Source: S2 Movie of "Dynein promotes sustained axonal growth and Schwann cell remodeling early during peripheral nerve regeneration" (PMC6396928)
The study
The authors use a laser to cut ventral motor nerves in living zebrafish larvae at 5 days post-fertilization, film the nerves afterwards, and test what the molecular motors kinesin-1 and dynein do in nerve regeneration.

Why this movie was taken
It shows a wild type nerve, the reference against which dynein heavy chain (dync1h1) mutants are compared. One panel, shown in grey. The marker is not named for this movie; it is most likely the mnx1:GFP transgene, which labels spinal motor nerves. Frames are probably maximum intensity projections of image stacks, and the methods give one time point every 15 minutes for this type of recording. The printed clock runs from 563 to 1073 min, presumably counted from the cut, though this is not stated. No scale bar is visible in the frames supplied. Yellow arrowheads were added by the authors; the caption does not explain them.

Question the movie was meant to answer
How do the cut motor axons of a wild type larva behave over these hours, and where do their tips go?

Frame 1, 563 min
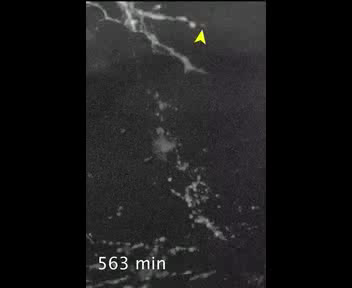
The ventral motor nerve carries motor axons from cell bodies in the spinal cord to the ventral trunk muscle. Kinesin-1 normally hauls cargo along their microtubules toward the terminals, while dynein carries material back and, in other neurons, also helps organise microtubules in growing tips. The laser cut separates the distal axons from their cell bodies, so the experiment asks how the surviving stumps regrow and find the old route, with this wild type nerve as the reference for dynein loss.

At 563 min, presumably about nine hours after the cut, the two sides are in opposite states. The proximal axons, taken to be those nearest the spinal cord at the top, remain continuous and brightly labelled. One process heads ventrally and ends in a broadened tip with a fine point, probably a growth cone; another, marked by the arrowhead, runs sideways off the ventral path and ends in a bead. Beyond a dark gap, the distal nerve and its muscle branches have broken into beads and short pieces, as expected of Wallerian degeneration. A ring-like cluster of debris and a hazy patch may mark phagocytes, which are unlabelled here. No axon visibly bridges the gap, though whether either tip is advancing cannot be judged yet.

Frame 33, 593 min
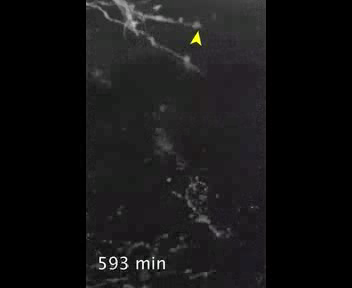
The cut axons are probing rather than growing steadily: over these 30 minutes neither tip makes net progress. The sideways process pushes its thin, faint tip slightly farther out by 578 min, then loses that extension by 593 min and ends in a rounded bead. The arrowhead moves out and back with it, so it evidently tracks this tip. The ventrally heading axon keeps its broad ending and its fine leading point in nearly the same place, while the shaft behind them becomes clearly thinner, probably as cytoplasm redistributes. Near the branch point a short ventral process appears.

Growth cones elsewhere advance and withdraw as actin protrusions form and collapse, and an extension lasts when microtubules enter and stabilise it. That stabilisation probably failed in the sideways tip, although neither cytoskeleton is labelled.

Distal to the gap, the fragments along the old route look sparser and the muscle branches remain broken. Nerve debris and off-nerve muscle fragments dim by about the same fraction, however, so imaging explains at least part of this loss and clearance cannot be judged from it. The ring-like cluster persists, and no axon crosses the gap.

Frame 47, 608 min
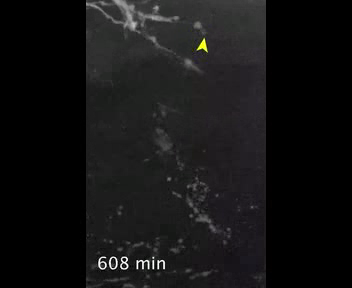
The sideways axon is probing again, this time in a new direction. Its end bead stays almost where it was, but a faint, short process now projects from it and bends ventrally, with the arrowhead following. This is probably a new actin-driven protrusion, and one time point cannot show whether it will last. The shaft behind the bead has become very faint. It may be thinning as cytoplasm redistributes or the axon is stretched, or it may have slipped out of focus; a break cannot be excluded.

The ventral axon's tip makes no clear progress. It keeps its slender leading point, and its shaft stays thin.

Beyond the gap, the end of the distal nerve piece below the ring-like cluster separates into beads, and a hazy patch seen beside the injury only at 593 min disappears. This fits continued fragmentation and a passing cell, perhaps a phagocyte, but such cells are unlabelled. The gap remains unbridged.

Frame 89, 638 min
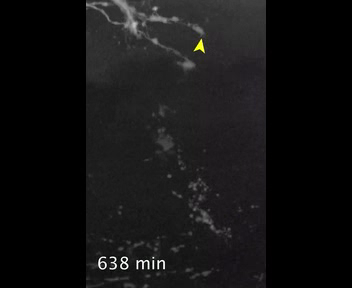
The cut axons are still remodelling their endings, and the two main tips now diverge. The sideways axon consolidates its ventral turn: its shaft, almost invisible at 608 min, shows again as a beaded line, and by 638 min its rounded end has become an elongated, curved tip where only a faint process had been. Labelled cytoplasm has probably filled that protrusion, with little net gain in reach. The return of the shaft argues against the break I had left open.

The ventral axon keeps its slender leading point through 623 min, then loses it and ends bluntly by 638 min, with a short spur pointing backward. Its shaft briefly separates into two strands, so it may contain more than one axon. Near the branch point, a short ventral process lengthens at 623 min and is gone by 638 min, when small specks lie nearby; it may have retracted or fragmented.

Distally, the ring-like cluster loosens into scattered beads, consistent with debris being rearranged or cleared. The gap remains unbridged.

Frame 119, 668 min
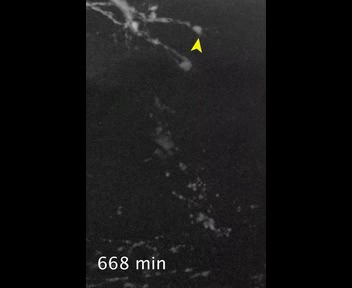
Both main axon tips lose ground slightly and round up, so the cut axons are still stalled rather than regrowing toward the old route. By 668 min the sideways axon has drawn its curved tip back into a compact bead, although its shaft still bends ventrally; the arrowhead follows it back. The ventral axon's end also becomes a round bulb. Its shaft parts clearly into two strands that meet near the bulb, strengthening the case for more than one axon, and the spur at 638 min was probably part of the second strand. Such swellings may form when protrusion fails while cargo keeps arriving, or when disorganised microtubules do not advance; neither is labelled.

Near the branch point, fine ventral processes appear at 653 min but are mostly faint specks by 668 min, suggesting further failed probing. Distally, a row of beads condenses into one rounded body, consistent with engulfment by an unlabelled phagocyte, though simple clumping would look similar. The gap remains unbridged.

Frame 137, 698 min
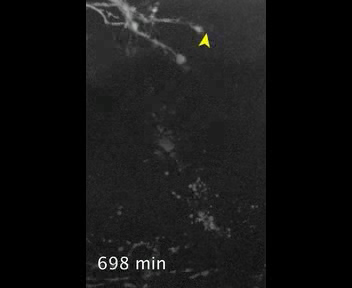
The ventral axon now retracts, so its bulb is losing ground rather than merely stalling. At 683 min the bulb still holds position and extends a hair-thin process into the gap, probably a filopodium. By 698 min the bulb is smaller, rounder and closer to the branch point, but the process is still there: it leaves the bulb as a thicker stub with a faint continuation beyond. The shaft is therefore pulling back while its far side keeps probing. The second strand is now short and indistinct, so it may have withdrawn, merged with the main shaft or dimmed. Retraction at this speed would fit actomyosin pulling against weak adhesion or poorly supported microtubules, none of which is labelled.

The sideways axon does the opposite on a small scale: its bead lengthens and tapers by 683 min and keeps a short, faint point at 698 min, with the arrowhead shifting outward. It is probing again with little net gain.

Distally, the wisps nearest the gap and the rounded body below the hazy patch are largely gone by 683 min, consistent with clearance. A faint spot appears in the gap, with no visible link to either side, so the gap remains unbridged.

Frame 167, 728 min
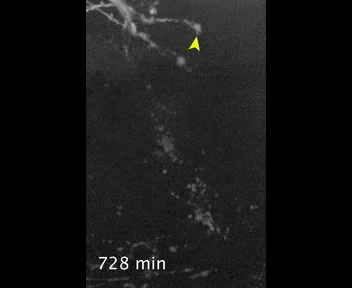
The ventral axon's link to its own tip is now thinning, while a different process begins growing ventrally. The bulb holds its place, but by 713 min the shaft just behind it has become faint, and by 728 min only a weak thread reaches it as the proximal stretch thickens into beads. Cytoplasm may be withdrawing toward the branch point, perhaps before the bulb is abandoned or reabsorbed, though a shift in focus could also dim the shaft. The process beyond the bulb is lost from view at 713 min, and a faint piece lies there again at 728 min, so probing on that side has not clearly ended.

Near the branch point, the faint ventral specks are replaced at 713 min by a short continuous process, which is longer and thinner by 728 min. It probably reflects renewed outgrowth, though earlier probes here failed. A small spot ahead of it in the gap is not visibly connected.

The sideways axon drops its outward point and bends its blunt tip ventrally again, with the arrowhead following. The distal debris changes little, and the gap remains unbridged.

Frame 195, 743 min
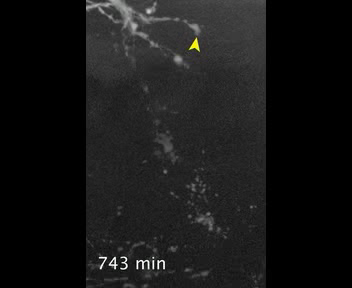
The cut axons keep remodelling without regrowing. The ventral axon's bulb slips slightly back toward the branch point, yet a thin thread still joins it to the proximal shaft, which weakens my suggestion that it was about to be abandoned. The faint piece seen beyond the bulb at 728 min is now a thicker, beaded process that meets the bulb. Continued probing from a retracting bulb would fit weak actin protrusion losing to tension in the shaft, but neither is labelled.

Near the branch point, the new ventral process becomes beaded and its far end fades, with no clear gain in length, so outgrowth has probably stalled. The sideways axon's tip broadens and curves ventrally, again with little added reach.

Distally, the wisps nearest the gap rearrange and the lower debris becomes more compact, consistent with clearance by unlabelled phagocytes. The spot in the gap brightens a little but still has no visible link, and the gap remains unbridged.

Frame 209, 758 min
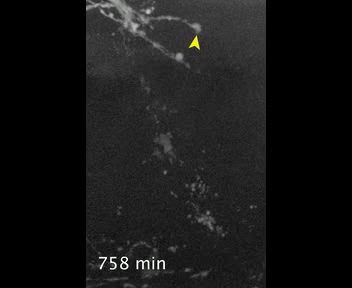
The ventral axon's link to its bulb recovers. The shaft that had thinned to a thread is again thick and continuous, so labelled cytoplasm has probably moved back outward, and the bulb is not being abandoned at this moment. Just behind the bulb the shaft again parts into two strands, so the second strand had probably merged or dimmed rather than withdrawn.

The bulb barely moves and now appears to sit beside the shaft line, while the process beyond it continues that line with a faint spot farther out. One axon may therefore end in the bulb while another passes it and probes onward, though a single axon with a side swelling would look similar.

In the gap, the small isolated spot draws out into a short, bent strand pointing along the old route. It may be the first part of a regrowing axon whose link is too thin to see, or debris being moved. Near the branch point, the stalled ventral process gives way to fine, faint loops.

The sideways axon rounds its curved tip back into a bead without gaining reach. Distal debris rearranges slightly, and no continuous axon bridges the gap.

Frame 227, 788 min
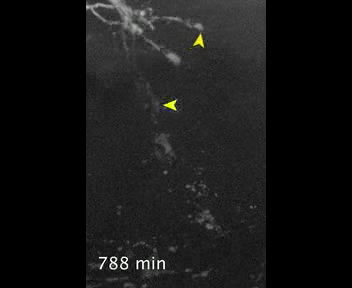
Regrowth along the ventral route probably begins here, from fine processes near the branch point rather than from the large bulb. By 773 min these processes reach farther ventrally as two faint threads, and a second arrowhead marks the small spot in the gap below them. By 788 min two faint, parallel strands lie in the gap, running toward the old distal nerve, and the arrowhead has moved ventrally to the leading end of one. The authors evidently treat this as an advancing tip, though the link to the branch point is too dim to be certain. In zebrafish lacking Schwann cells, cut motor axons fail to regrow to their original targets (PMC7957880), so Schwann cells along the old nerve may guide this growth, but they are unlabelled here.

The ventral bulb enlarges, elongates and draws back slightly; the process beyond it is a detached piece at 773 min and gone by 788 min. The sideways axon gains almost nothing. Distally, the bead cluster becomes sparser, consistent with clearance ahead of regrowth.

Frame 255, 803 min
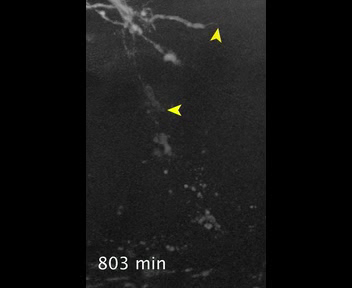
Two axons are now extending. The sideways axon moves fastest: its end bead flattens into a thicker, straighter shaft that reaches slightly farther, and a hair-thin process projects well beyond it, with the arrowhead following. Labelled cytoplasm has probably flowed into the tip behind a new filopodium, although earlier probes here collapsed and this one still points off the ventral route.

The faint axon in the gap gains a little ground ventrally. It widens into an elongated body, and a fine thread now rises from it toward the processes near the branch point, which strengthens the case that this is a regrowing axon. A phagocyte holding labelled debris could also look like this body, so its later path matters.

The ventral bulb stays put but regains a short process on its far side, while its shaft becomes beaded. Distally, the hazy patch separates into lobes and the bead cluster into fewer, rounder spots, consistent with continuing clearance.

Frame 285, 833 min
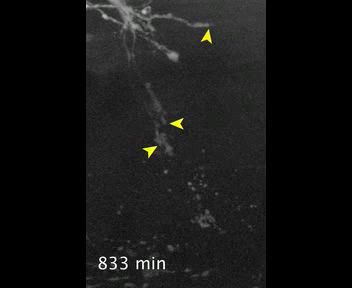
Regrowth now favours the ventral route, where two thin strands advance while the larger proximal endings lose ground. By 818 min a second strand runs beside the elongated body and reaches the hazy patch, where the authors add an arrowhead. By 833 min its marked tip lies farther along the patch, and the first tip, static until 818 min, also moves ventrally. Two fine processes leaving the branch point become clearer, and a faint thread from them leads toward the body. This favours regrowing axons over a debris-filled phagocyte. The second may be following the first or a shared Schwann cell track, but neither guidance nor adhesion is labelled, and the patch hides where axon ends and debris begins.

The sideways axon fills its hair-thin process by 818 min, almost to where that process had ended, then draws back by 833 min and gives up about half of its recent gain, leaving a faint thread ahead. The ventral bulb likewise extends its far process, then loses it and rounds up. Microtubule support probably failed in both.

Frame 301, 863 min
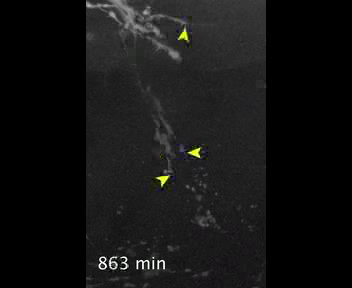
The ventral route now carries the real regrowth: two axons advance along it as the sideways axon withdraws. By 848 min the first axon is a straight strand, distinct from its neighbour, whose marked tip has jumped ventrally. By 863 min it gains only a little more and ends in a narrow tip joined to its shaft. The second axon lags at first, then by 863 min sends a thin, straight process just past a bead that lay in its path. Near the branch point, one of the two fine ventral processes breaks up, while the other stays continuous with the thread into the gap, which strengthens the regrowth reading. The hazy patch resolves into a curved process, so some of what I called debris there was probably axon.

The sideways axon shortens at both steps, leaving a faint thread like a retraction fibre. In the regenerating pectoral fin of zebrafish, mistargeted motor fascicles are selectively retracted (PMC10464982); selective stabilisation of on-route axons could do this here, but neither cytoskeleton nor guidance is labelled. The ventral bulb, now with fine side spikes on its shaft, stays nearly in place.

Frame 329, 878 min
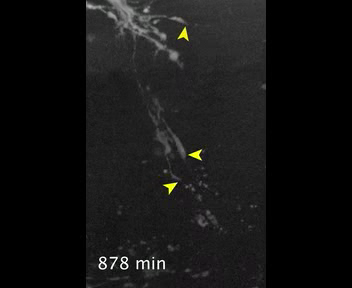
Both ventral axons keep advancing, each in its own way. The second sends its thin process past the bead and bends toward the debris trail of the old nerve, where it spreads into a small wedge, probably a growth cone turning. The bead stays behind beside the shaft, so it was debris rather than the tip.

The first axon gains little length but thickens from a thread into a club with a faint leading point. Labelled cytoplasm has probably filled the process, perhaps as microtubules enter and stabilise it. The thread from the branch point is also easier to follow, supporting continuity with the proximal nerve.

The sideways axon stops withdrawing; its end swells while the thread beyond it fades to specks. The ventral bulb rounds up in place and regrows a far process, and a second stout process lying between it and the sideways axon now ends in a small round swelling. Distally, the debris cluster separates into two rounded bodies, consistent with unlabelled phagocytes packaging it.

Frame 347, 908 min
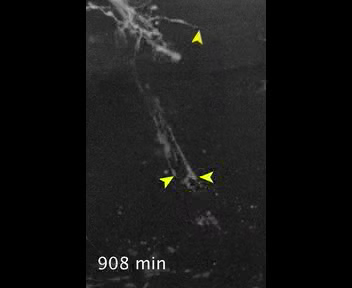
The two ventral axons now part ways: the first keeps regrowing along the old route while the second overreaches and pulls back. By 893 min the first axon's club has moved well ventrally as a wedge with a fine leading point. By 908 min its shaft is thin and straight and its tip splays among the debris specks, probably a growth cone exploring remnants of the old nerve, though specks and cone fingers cannot be fully separated here.

The second axon completes its turn and reaches a debris bead by 893 min, then by 908 min ends in a bead near its former bend. Its outer segment probably retracted for want of adhesion or microtubule support, although one arm of the first axon's cone now covers the place where its tip had been.

The thread from the branch point is now thicker and nearly continuous, firmly supporting a proximal origin for this regrowth. The sideways axon re-extends a thin process off route, which thickens by 908 min as its marked tip eases back slightly. The ventral bulb loses its far process and becomes a blunt club without advancing.

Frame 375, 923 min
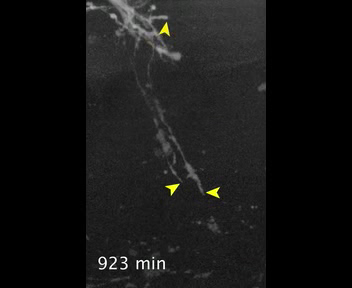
Both ventral axons now advance while the off-route one collapses again. The first axon turns its splayed ending into a single thick process that reaches farther along the old route, leaving short side spurs where the cone had spread. The growth cone has probably committed to one protrusion, which microtubules and cytoplasm then filled. Most of the debris specks that had kept their places around this tip are gone, and the cluster below also loses about a third of its signal, so remnants were cleared, or swept up, just as the axon arrived. The second axon regrows a thin, tapered process ventrally, recovering part of its earlier loss.

A second fine thread now runs from the proximal shaft near the bulb, through a small bead that had been the upper end of the regrowing strands, toward those strands. The two axons may therefore have separate proximal origins, though their paths merge in the gap.

The sideways axon retracts sharply to a blunt stub, extending the contrast between on-route and off-route growth. The ventral bulb stays stalled. What cleared the debris is not labelled; phagocytes are the likely agents.

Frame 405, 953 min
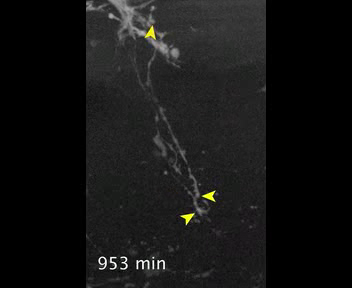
The two ventral axons converge on the old route, and the second overtakes the first. At 938 min the first axon's thick process shortens slightly and broadens into a wedge, probably a growth cone spreading as it pauses, while the second axon reaches its side. By 953 min the second axon's marked tip lies ahead, joined to its shaft by a faint, beaded line, and the first has narrowed with almost no net gain. The second may be using the first, or a shared Schwann cell track, as a substrate. A ring now sits at the meeting point; it could be curled growth cone processes or membrane around an unlabelled phagocyte, and here the two endings cannot be fully separated.

The thread from near the bulb thickens into a continuous shaft, supporting it as a main proximal source. The sideways axon withdraws almost to its base, but by 953 min a spur near the bulb sends a new hair-thin process off route, with a faint streak at its end. The bulb rounds up beside fine processes from the stump. Distally, the debris cluster nearly vanishes by 953 min, consistent with clearance or phagocyte departure.

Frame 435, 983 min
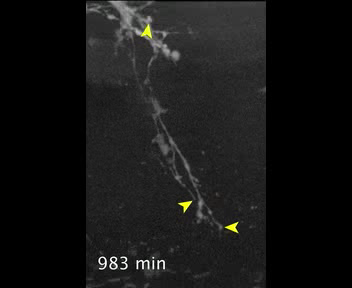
The first axon regains the lead along the old route while the second loses ground. By 968 min the first axon's end has reached the second's and swelled into a blunt growth-cone-like ending, with a faint beaded thread ahead. By 983 min a thin, continuous process ends in a small bead about as far out as that thread had reached. A filopodium probably scouted first, then cytoplasm and perhaps microtubules followed, although the process settles at a slightly different angle.

The second axon's marked tip holds until 968 min, then withdraws to beside the first shaft. A beaded clump stays ahead of it, apparently joined to the first axon, so it may be a side branch or material left behind; ownership is unclear. The ring is gone by 968 min, favouring curled growth cone processes, though a departing phagocyte could do the same.

The sideways axon stays a stub. The hair-thin off-route process from the spur near the bulb splays into a few fine fingers at 968 min, like a small growth cone, and its base is firmer by 983 min. The bulb loses most of its fine processes without advancing, and a narrow waist forms behind it.

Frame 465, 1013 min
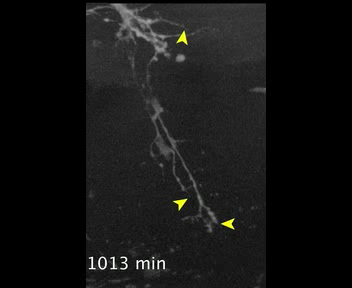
The leading ventral axon stops extending and branches. By 998 min its fine outer process has shortened and its ending has gathered into a compact, star-like cluster. By 1013 min that cluster has opened into at least three arms: a thick one at the arrowhead, a spiky ventral one and a thin one reaching sideways. This is probably a growth cone exploring a choice of paths. The beaded clump of uncertain ownership now looks like one of this axon's own branches.

The second axon withdraws and thickens by 998 min, then holds its end bead there while a fine process reaches ahead of it and another links it to the first shaft. Beside it, a new curved process loops around the hazy patch.

The proximal bulb rounds up on a narrow neck at 998 min and sits apart from the shaft by 1013 min. It has probably been shed, though a thread too faint to detect could remain. The stump behind it keeps short processes.

The sideways axon quickly re-extends a thin process by 998 min, clearer by 1013 min, and the neighbouring hair-thin process thickens and lengthens. Off-route growth therefore persists alongside the regrowth on the old route.

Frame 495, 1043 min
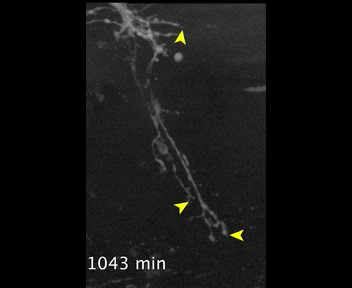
The leading ventral axon consolidates two of its exploratory arms. At 1028 min its branch point swells into a knot with thin, partly broken arms beyond. By 1043 min the knot has drawn out into two thicker, linked branches that reach slightly farther ventrally, while the sideways arm stays thin but attached. Cytoplasm and perhaps microtubules have probably filled the two favoured arms, though neither yet dominates.

The second axon regains ground by 1028 min, then holds with a small fork. The curved process around the hazy patch thickens into a ventral hook, so a third axon or a branch may be growing there; the patch tightens into an oval body, perhaps an unlabelled cell holding debris. The thread from the branch point is more continuous.

Off route, the sideways axon thickens but draws back slightly by 1043 min, and its neighbour loses its long tip, leaving faint specks. The separated bulb stays smooth and round with no visible link, supporting shedding.

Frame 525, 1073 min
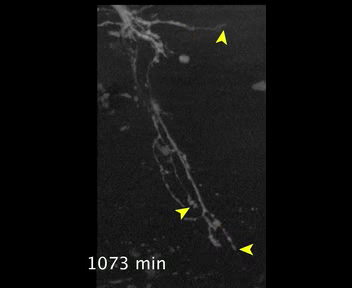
The cut axons end the movie growing both on and off the old route. A third ventral process, only suspected at 1043 min, lengthens by 1058 min and then runs as a thin beaded line nearly to the second axon's tip, though it could be an axon or a branch.

The leading axon curls its marked arm back at 1058 min, while the neighbouring arm sends out a fine point. By 1073 min a slender beaded process carries the marked tip farther ventrally, and the other arm thickens into a hook. The sideways arm persists. The second axon reaches toward the leader's branch point, then withdraws to a swollen clump.

Off route, the sideways axon puts out only a fine side spike at 1058 min, then rapidly extends a thin, fork-tipped process by 1073 min. Its neighbour collapses to a detached-looking bead at 1058 min and is gone by 1073 min. Wild type regrowth here is therefore net ventral advance through repeated extension and loss, without complete suppression of wrong-way growth. Microtubule stabilisation may decide which probes last, but it is unlabelled, and muscle reinnervation is not shown.

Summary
The motor nerve carries axons from the spinal cord to ventral muscle. After the laser cut, the isolated distal axons fragment while the connected stumps regrow. At 563 min the distal nerve is already beaded debris, and two stout proximal axons end short of the gap, one ventral and one sideways. Until about 758 min both probe and withdraw, and the ventral axon ends in a bulb. From about 758–788 min faint strands appear in the gap, fed by fine processes near the branch point. By 923 min two marked axons run along the old route, and a second proximal source, a thread from near the bulb, joins them and thickens by 953 min. The leading tip makes about 85% of its net advance by 983 min, then slows to less than half its earlier pace while it branches, and reaches the lower debris zone by 1073 min with a possible third axon beside it. The sideways axon collapses by 923–953 min, then re-extends. Kinesin-1 and dynein probably support this growth by moving cargo and organising microtubules; in cultured neurons dynein also resists myosin-driven retraction (PMC4491617). The movie shows neither motor nor microtubules.

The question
The cut axons regrow by repeated extension and withdrawal, with net ventral advance after a long stall; the leading marked tip moves forward in 16 of its 20 steps. Two marked tips follow roughly the old nerve route: they enter the gap and reach the old distal nerve at 773–833 min, are well along it by 923 min, and the leader is farthest by 1073 min. The third marked tip stays off route, reaching sideways at 803 min, shrinking to a stub at 923 min and extending again at 1073 min. The movie answers clearly for this nerve's behaviour and tip paths, but only partly for wild type in general: it is one nerve, growth is still under way, early links in the gap are faint, and muscle reinnervation is not shown.

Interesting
1. Fine processes, not the large bulb, begin the ventral regrowth, and the bulb sits apart from the nerve by 1013 min, although a thread from the shaft behind it becomes a main route. Swollen endings may be stalled and later shed while the same stump sprouts elsewhere. The stall is clear; shedding is likely, though a faint thread or phagocyte uptake could be missed. Single-axon labelling with a membrane marker and a macrophage reporter would test this.

2. The sideways axon shrinks as ventral axons extend (833–863 and 908–953 min), then regrows. Branches of one neuron might compete for microtubules or cargo, but the evidence is weak: across the movie, steps of the sideways tip and of the leading ventral tip show no correlation, in the last step both jump forward together, and shared origin is unknown. Single-neuron labelling with EB3 comets, then laser removal of one branch, could test it. Selective retraction of mistargeted motor axons, seen in the regenerating zebrafish fin (PMC10464982), is an alternative, though here the off-route growth returns.

3. Debris thins gradually from about 788 min, and a further loss at 923–953 min coincides with the axons' arrival; later strands converge near the leader. Clearance may permit growth, arriving axons or their companions may aid clearance, and pioneers or Schwann cells may guide followers. The earlier drop in debris signal, before about 610 min, is shared by fragments off the nerve and may be partly imaging. The sequence is fairly clear, the causes are not. Macrophage or Schwann cell reporters with ablation, or ablation of the leader, could separate these.

